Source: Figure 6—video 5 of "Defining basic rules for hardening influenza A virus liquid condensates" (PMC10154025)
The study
The authors change temperature, the concentration of components, or the interactions between viral ribonucleoproteins (vRNPs) in influenza A virus-infected cells, and test how the cytosolic viral inclusions respond. The interactions are changed with the drug nucleozin.

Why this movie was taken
It is the vehicle (DMSO) control of a fluorescence loss after photoactivation (FLAPh) experiment. Human A549 cells were infected with PR8 virus, co-transfected with mCherry-NP and photoactivatable GFP-NP (paGFP-NP), and imaged live after 12 h of infection. NP, the viral nucleoprotein, stands in for vRNPs. Merged channels: red is mCherry-NP; green is paGFP-NP, which fluoresces after 405 nm light. The yellow circle appears to be the photoactivated region; the exact moment of activation is not stated. One frame per second; the printed clock runs from 00:00:00 to 00:02:06, and some frames are repeats. The printed scale bar reads 50 µm, but the figure legend gives 10 µm for the stills, so the scale is uncertain.

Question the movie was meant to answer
After photoactivation in one region, how does the green NP signal behave over time, inside and outside that region?

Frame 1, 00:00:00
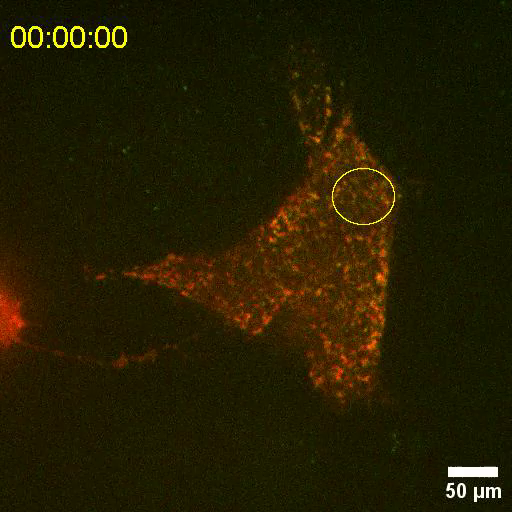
This A549 cell is in the late phase of influenza A infection, when the nucleus exports new viral ribonucleoproteins (vRNPs), each a genome segment coated with NP and carrying the viral polymerase. From earlier work, vRNPs bind Rab11 membranes and gather near ER exit sites in liquid condensates, thought to help the eight different segments meet and assemble. These inclusions normally fuse, split and exchange material. Nucleozin, which bridges NP molecules, hardens them; this cell received only DMSO, so its inclusions should stay liquid.

The experiment switches on paGFP-NP in one region and follows where that marked pool goes. Its loss from the region, and its gain elsewhere, would report how readily vRNPs leave and spread, while mCherry-NP shows all inclusions throughout.

At the start, mCherry-NP already forms many small cytosolic puncta, dense along the cell edges and in the protrusions, over a weaker diffuse pool. No bright nucleus stands out, consistent with NP having largely moved to the cytosol. Inside the circle, paGFP-NP is no stronger than elsewhere, so the region is probably not yet activated. The faint paGFP-channel signal in puncta across the cell could be slight background activation or bleed-through from mCherry.

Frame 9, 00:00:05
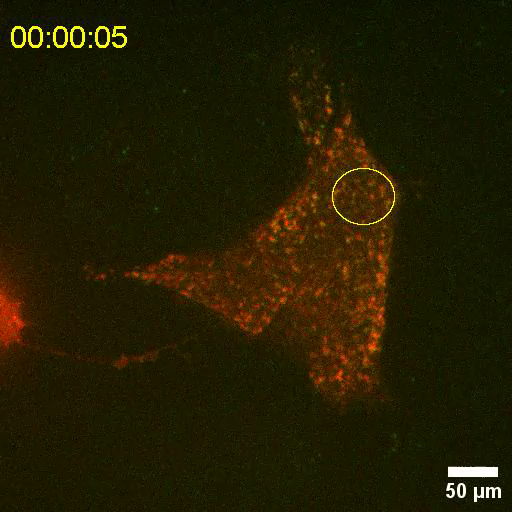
The vRNP inclusions are mobile before any pool has been marked. Over five seconds the mCherry-NP puncta inside the circle and in the central cytoplasm change arrangement from one second to the next, while the cell outline and the crowded inclusions along its edges stay in place. The cell is therefore not moving appreciably; the inclusions are shifting within it. Most change too much between frames to follow individually, so I cannot separate fusion or splitting from puncta passing each other or leaving the focal plane.

The motion is probably a mix of jostling in the cytoplasm and short transport steps of the Rab11 membranes that carry vRNPs; in other studies, such membranes move along microtubules.

paGFP-NP still shows no rise inside the circle compared with the rest of the cell, so this is still the pre-activation baseline. It shows that inclusions can move locally, but not yet how far their vRNPs travel or whether they exchange.

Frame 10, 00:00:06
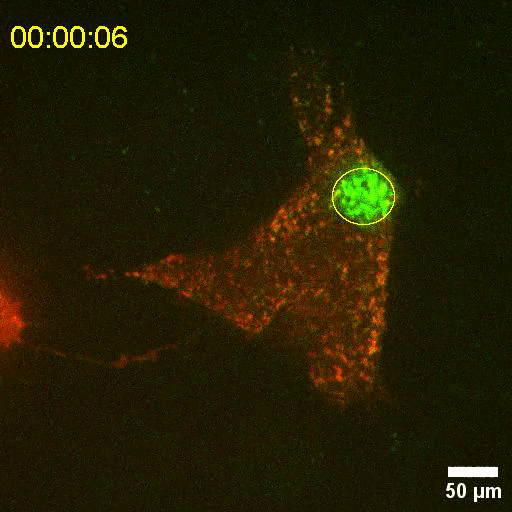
The 405 nm light has now switched on the paGFP-NP inside the circle, confirming it as the activated region and marking this local NP pool for tracking. Within one second the signal there goes from baseline to very bright, while the rest of the cell stays near its earlier level. So fast and confined a rise fits light converting the fluorophore of NP already present, not new synthesis or recruitment.

The marked NP is clumpy, with bright patches separated by darker gaps, so much of it is probably in or around inclusions. Diffuse NP may fill in between, but the signal is too strong to separate the two, and it hides the mCherry-NP puncta beneath.

A faint paGFP-NP halo lies just outside the circle. It could be freely diffusing NP already escaping, but scattered activation light or blur would look the same. No brightly marked inclusions appear farther away yet, so this is essentially the starting point for measuring loss.

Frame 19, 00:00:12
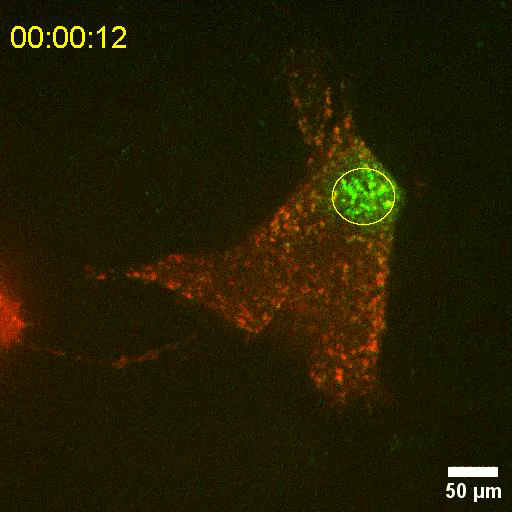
The marked NP is separating into a pool that leaves quickly and a pool that stays in inclusions. Within six seconds the nearly continuous paGFP-NP signal in the circle dims and opens into distinct puncta and short chains with darker gaps between them. The filling between inclusions fades most over the first few seconds, then the change slows. The fast pool is probably free NP or small vRNP complexes diffusing away, while NP held in inclusions leaves more slowly.

Bleaching could add to the loss, but paGFP-NP also rises in the cytoplasm bordering the circle, notably toward the upper protrusion, which supports real escape. This makes escaping NP a likelier source of much of the halo, though blur still contributes.

Some mCherry-NP puncta near the circle now carry more paGFP signal. They may have received marked vRNPs or moved out of the circle, or simply overlap diffuse NP. The distant inclusions show no clear gain, so spread is still local.

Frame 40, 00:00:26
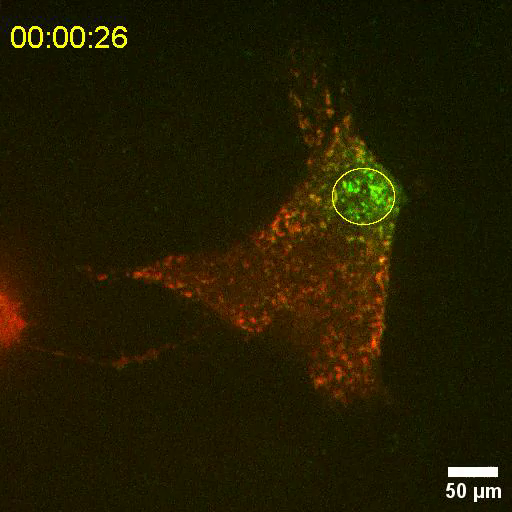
The inclusions are now giving up their marked NP more slowly, and inclusions just outside the region are gaining it. Over these 14 seconds paGFP-NP in the circle declines gradually, leaving smaller, more separate puncta that keep rearranging, with darker cytoplasm between them. This supports a slower pool held in inclusions, though bleaching may still contribute.

Outside, puncta at the base of the upper protrusion and along the cell edge below the circle now carry paGFP-NP together with mCherry-NP. The signal sits in discrete spots, so blur or diffuse NP alone cannot explain it. Either marked inclusions have moved out, probably on Rab11 membranes, or resident inclusions have taken up marked vRNPs, by exchange or fusion; I cannot follow single puncta well enough to choose.

The gain is strongest near the circle and fades with distance. Inclusions in the left protrusion and the lower lobe show no clear rise, so on this timescale most marked NP in inclusions stays local.

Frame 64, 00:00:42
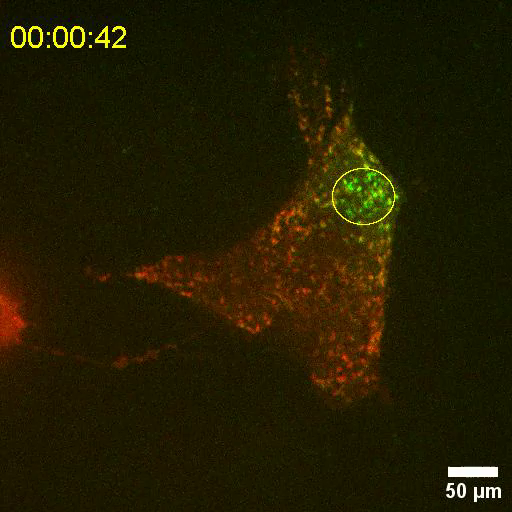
The marked NP keeps spreading outward through the inclusion network, but the inclusions bordering the region have stopped gaining it. Over these 16 seconds the paGFP-NP in the circle falls by about a fifth, and the clusters seen earlier give way to smaller, separate puncta. Inclusions right beside the circle now hold steady or dim slightly, so they are probably passing marked NP on about as fast as they receive it, with bleaching added. Farther out, in the upper protrusion and down the adjoining edge, paGFP-NP still rises relative to mCherry-NP. Distant inclusions keep the same ratio, so unequal bleaching of the two markers does not explain that rise.

Some puncta within the circle, mostly near the cell edge, now visibly carry both markers. mCherry-NP has labelled inclusions there from the start and its level in the region does not rise, so fading paGFP-NP is probably uncovering it; exchange with unmarked vRNPs is likely in a liquid inclusion, but this overlap does not show it. The breakup of clusters could be splitting, or simply neighbours drifting apart.

Inclusions in the left protrusion and lower lobe still show no gain. Spread is therefore graded with distance, which fits short, repeated transport and exchange steps better than rapid mixing across the cell.

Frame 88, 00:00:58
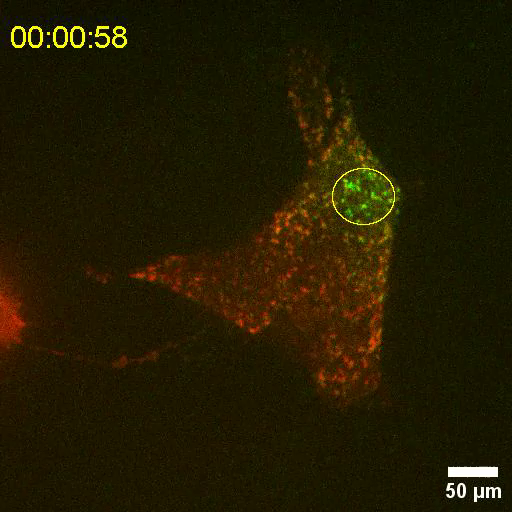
The inclusions in the region keep losing marked NP, but unevenly. Over these 16 seconds many paGFP-NP puncta in the circle fade or disappear, and the total falls by about another fifth. A cluster on the side facing the cell interior hardly dims and stays in place. Unlike most bright puncta around it, this cluster carries little more mCherry-NP than the surrounding cytoplasm, so it may be an unusual NP body that mixes poorly with the rest, rather than an ordinary inclusion. Puncta leaving focus and bleaching could also contribute to the unevenness.

Outside, inclusions at the base of the upper protrusion keep their paGFP-NP relative to mCherry-NP, so the gain there is holding, although both markers slowly dim. Marked NP also reaches farther down the adjoining edge: a paGFP-rich punctum appears there at about 52 seconds, shifts along the edge within about two seconds, and stops beside inclusions roughly one region-width beyond the circle. This looks like a marked inclusion moving as a unit, perhaps on Rab11 membranes, though I did not see it leave the region.

The left protrusion and lower lobe still show no clear gain, so mixing across the cell remains incomplete after almost a minute.

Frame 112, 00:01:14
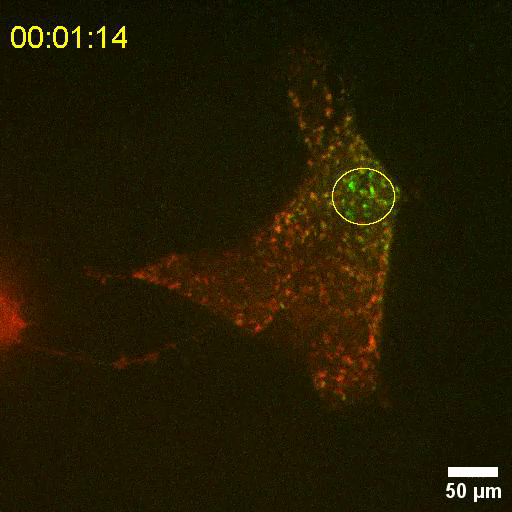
A strongly marked inclusion has now settled outside the region, the clearest sign so far that marked material travels in a discrete unit. At 60 seconds a compact punctum appears on the cell edge a short way below the circle, about as bright in paGFP-NP as the brightest inclusions inside, and it stays almost in place to the end of the interval. It also carries mCherry-NP. A whole inclusion, moved on Rab11 membranes and then tethered at the edge, is the likely source, since gradual exchange would brighten a resident inclusion more slowly; arrival from another focal plane is also possible.

Inside the circle, paGFP-NP puncta get fewer and dimmer. The bright cluster facing the cell interior now looks more compact, as a liquid inclusion might after fusing or relaxing, though neighbours drifting away would look the same. An elongated paGFP-NP signal nearby also carries mCherry-NP and could be an inclusion in motion or several aligned puncta.

Inclusions toward the upper protrusion still carry both markers, with a slight decline in paGFP-NP. One paGFP-positive spot appears at about 71 seconds in the recess between the left protrusion and the lower lobe, far from the circle. It may be a rare long-range traveller, but I did not see its path. Most distant inclusions remain unmarked.

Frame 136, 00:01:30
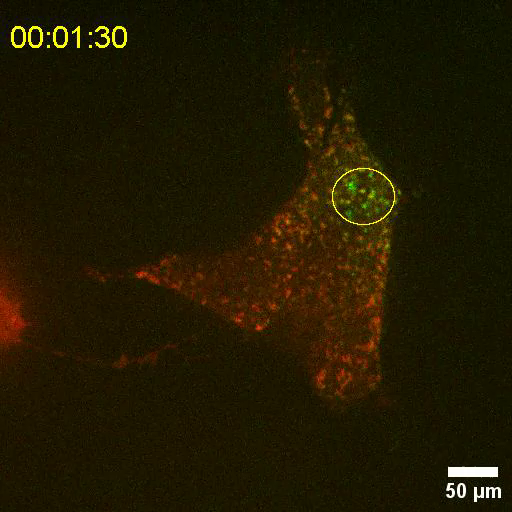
The inclusions left in the region keep dimming at a similar slow proportional pace, but less of this now looks like export. Over these 16 seconds paGFP-NP in the circle falls by about a fifth, and the inclusions around the region dim as well instead of gaining. Bleaching, or marked NP becoming too dilute or leaving focus, therefore probably accounts for much of the loss, with little net transfer to neighbours. The cluster facing the cell interior fades a little less and stays in the same place, so it is probably a slowly exchanging or tethered body. Its outline fluctuates between compact and drawn out, so I see no steady rounding after fusion.

The elongated signal breaks up, reappears and ends as a compact spot carrying both markers, so it was more likely several shifting puncta than one stretched inclusion. Because mCherry-NP labels inclusions throughout, carrying both markers is expected and does not by itself show exchange.

Outside, the marked inclusion on the edge below the circle holds its position, as if docked, while it dims somewhat. The distant spot between the left protrusion and lower lobe fades within several seconds, so it was not lasting delivery.

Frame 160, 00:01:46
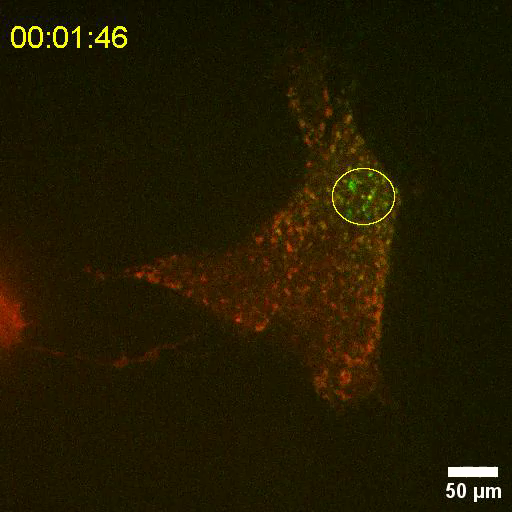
The region and its surroundings are now dimming together, which suggests that net spread of marked NP has largely ended. Over these 16 seconds paGFP-NP falls gradually and by a similar modest fraction inside the circle and in the inclusions beside it, with no sudden drop on either side of the region. Such a shared fade fits bleaching, or dilution below what can be seen, better than continuing transfer to neighbours, although inclusions may still be exchanging NP in both directions.

The cluster facing the cell interior barely moves and dims only slightly. Its fixed position while neighbouring puncta shift strengthens the case for tethering. The compact spot with both markers near the middle is now among the brightest, and the two signals coincide, consistent with one inclusion carrying both forms of NP.

Outside, the marked inclusion that had sat on the edge below the circle disappears between 97 and 98 seconds. So abrupt a loss fits departure or movement out of focus, not gradual release of NP. Inclusions at the base of the upper protrusion and along the nearby edge still carry both markers, while the lower lobe and left protrusion remain dominated by mCherry-NP. The gradient from the region therefore persists after 100 seconds of marking.

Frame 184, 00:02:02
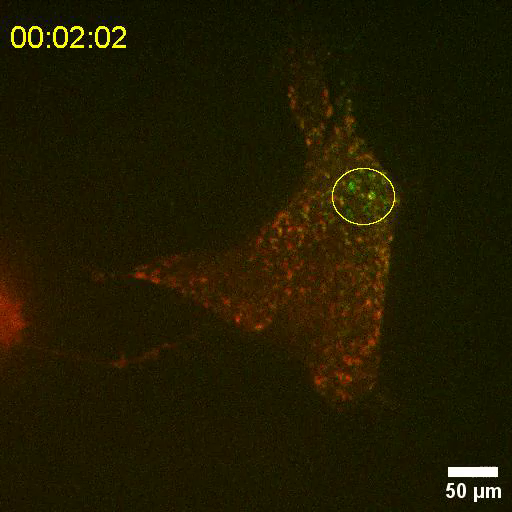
The system is in its slow phase: the inclusions in the region hold a small remnant of marked NP, and it dims together with the marked inclusions outside. Over these 16 seconds the remaining paGFP-NP puncta keep shifting, and most end dimmer. The cluster facing the cell interior stays in place but loses about a fifth of its signal, steadily. It is therefore not fully protected from whatever dims the rest; bleaching, slow exchange or a small focus change would each do this.

The spot carrying both markers near the middle persists through the interval with only small shifts, and its two signals stay together. That makes a chance crossing of two inclusions unlikely and favours both forms of NP in one inclusion, or a stable pair. Since mCherry-NP was present in inclusions before activation, this shows a long-lived inclusion rather than the arrival of new vRNPs.

Outside, inclusions near the circle still carry both markers, while the left protrusion and lower lobe remain mostly mCherry-NP. Nearly two minutes after activation, local loss is extensive but cell-wide mixing is incomplete. Whether this is faster than in hardened inclusions needs the nucleozin movie.

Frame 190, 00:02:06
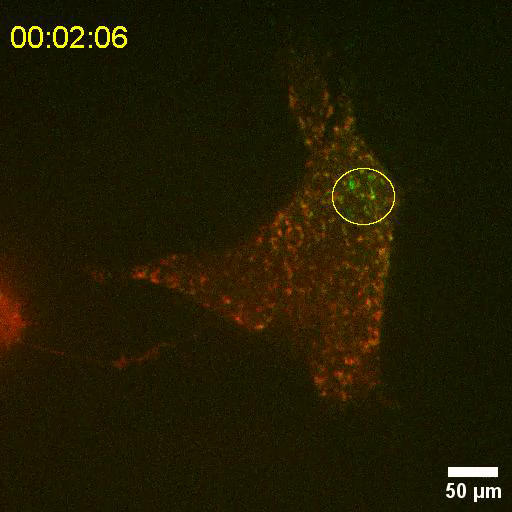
The system stays in its slow phase, with no net loss of marked NP that I can resolve over these last four seconds. The cluster facing the cell interior is in the same place and about as dim as at 02:02; its slight brightening at the very end is shared by the rest of the region, so it looks like a focus or intensity fluctuation and does not undo the gradual fading seen before. The spot that carried both markers still does: a thin paGFP-NP extension shifts around it, but the mCherry-NP signal stays with it. A single inclusion that briefly deforms, or one touching a neighbour, would both fit.

Inclusions beside the region still carry both markers, while the lower lobe and left protrusion remain mostly mCherry-NP. Two minutes after activation, the marked pool has thus shown fast early loss with local spread, then a slow fade inside and outside the region together. The early phase fits mobile NP and inclusions leaving the region; in the late phase, bleaching and exchange cannot be separated here.

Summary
In this influenza A-infected cell, vRNPs collect in many small cytosolic inclusions, which rearrange within seconds while the cell outline stays nearly fixed (00:00:00–00:00:05). Work elsewhere shows that these inclusions contain Rab11 membranes and form near ER exit sites (PMC6456594, PMC10695400), and links them to genome assembly.

At 00:00:06, light marked the paGFP-NP in one region. About a third of the signal left within six seconds, mostly from between inclusions, probably as free NP or small complexes, leaving a slower pool in puncta. Neighbouring inclusions gained paGFP-NP until about 00:00:26; the gain then moved a little farther along the edge and into the upper protrusion. Discrete marked puncta also appeared outside: one reached the edge below the region at about 00:00:52, and a bright one sat closer to the region from 00:01:00 to 00:01:37. From about 00:00:42 the region and its surroundings dimmed roughly in step.

Distant inclusions stayed mostly unmarked. The system therefore behaves as mobile inclusions that lose NP at different rates and share it mainly with neighbours. Transport of whole inclusions, molecular exchange, fusion and bleaching remain unseparated.

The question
The movie answers the question partly. Inside the region, paGFP-NP above its starting level falls to about 68% at 00:00:12, 49% at 00:00:26, 30% at 00:00:58 and 11% at 00:02:06. This fits a fast phase of about 3 seconds and a slow one of about 60 seconds, though the brightest early signal is clipped. In other work, bleached inclusions recovered GFP-NP with a half-time of about 3 seconds, often incompletely (PMC6456594). Outside, paGFP-NP rises first as a halo, partly blur, and then in puncta along the adjoining edge and at the base of the upper protrusion. The left protrusion and lower lobe show no lasting gain.

Early loss is largely redistribution, because neighbours gain as the region falls. Late loss is not matched by gain elsewhere, so bleaching, dilution or focus may dominate it. In the companion nucleozin movie the region keeps about a third to a half of its signal at 00:02:06, against about a tenth here. That agrees with slower loss from hardened inclusions, but it is one cell each, with heavy clipping there and no bleaching correction.

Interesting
1. The interior-facing cluster keeps paGFP-NP longer than its neighbours and stays in place (00:00:26–00:02:06), losing roughly half while the region as a whole loses nearly four fifths. Unlike most bright puncta it carries little extra mCherry-NP. It may be a poorly mixing NP body, or an inclusion tethered near an ER exit site. High confidence in its persistence, low in the cause. Test: track it with ER exit site and Rab11 markers, and photobleach it and its neighbours singly.

2. The bright marked punctum on the edge below the region appears within about a second, stays for about 37 seconds and vanishes within a second. It could be an inclusion carried there, docked and released, or one passing through the focal plane. High confidence in the event, moderate in transport. Test: faster imaging in three dimensions with microtubule and Rab11 markers, with and without nocodazole.

3. A thin process running from the bright neighbouring cell toward this one carries beaded mCherry-NP throughout. The beads hold their pattern, so no cargo movement is visible. It could be a nanotube, which carries vRNPs between cells in other work (PMC8443049), or a retraction fibre. The process is clear; its connection to this cell and any transfer are not. Test: label membrane and actin, photoactivate NP in one cell and look for it in the other, with neutralising antibody blocking spread by free virus.

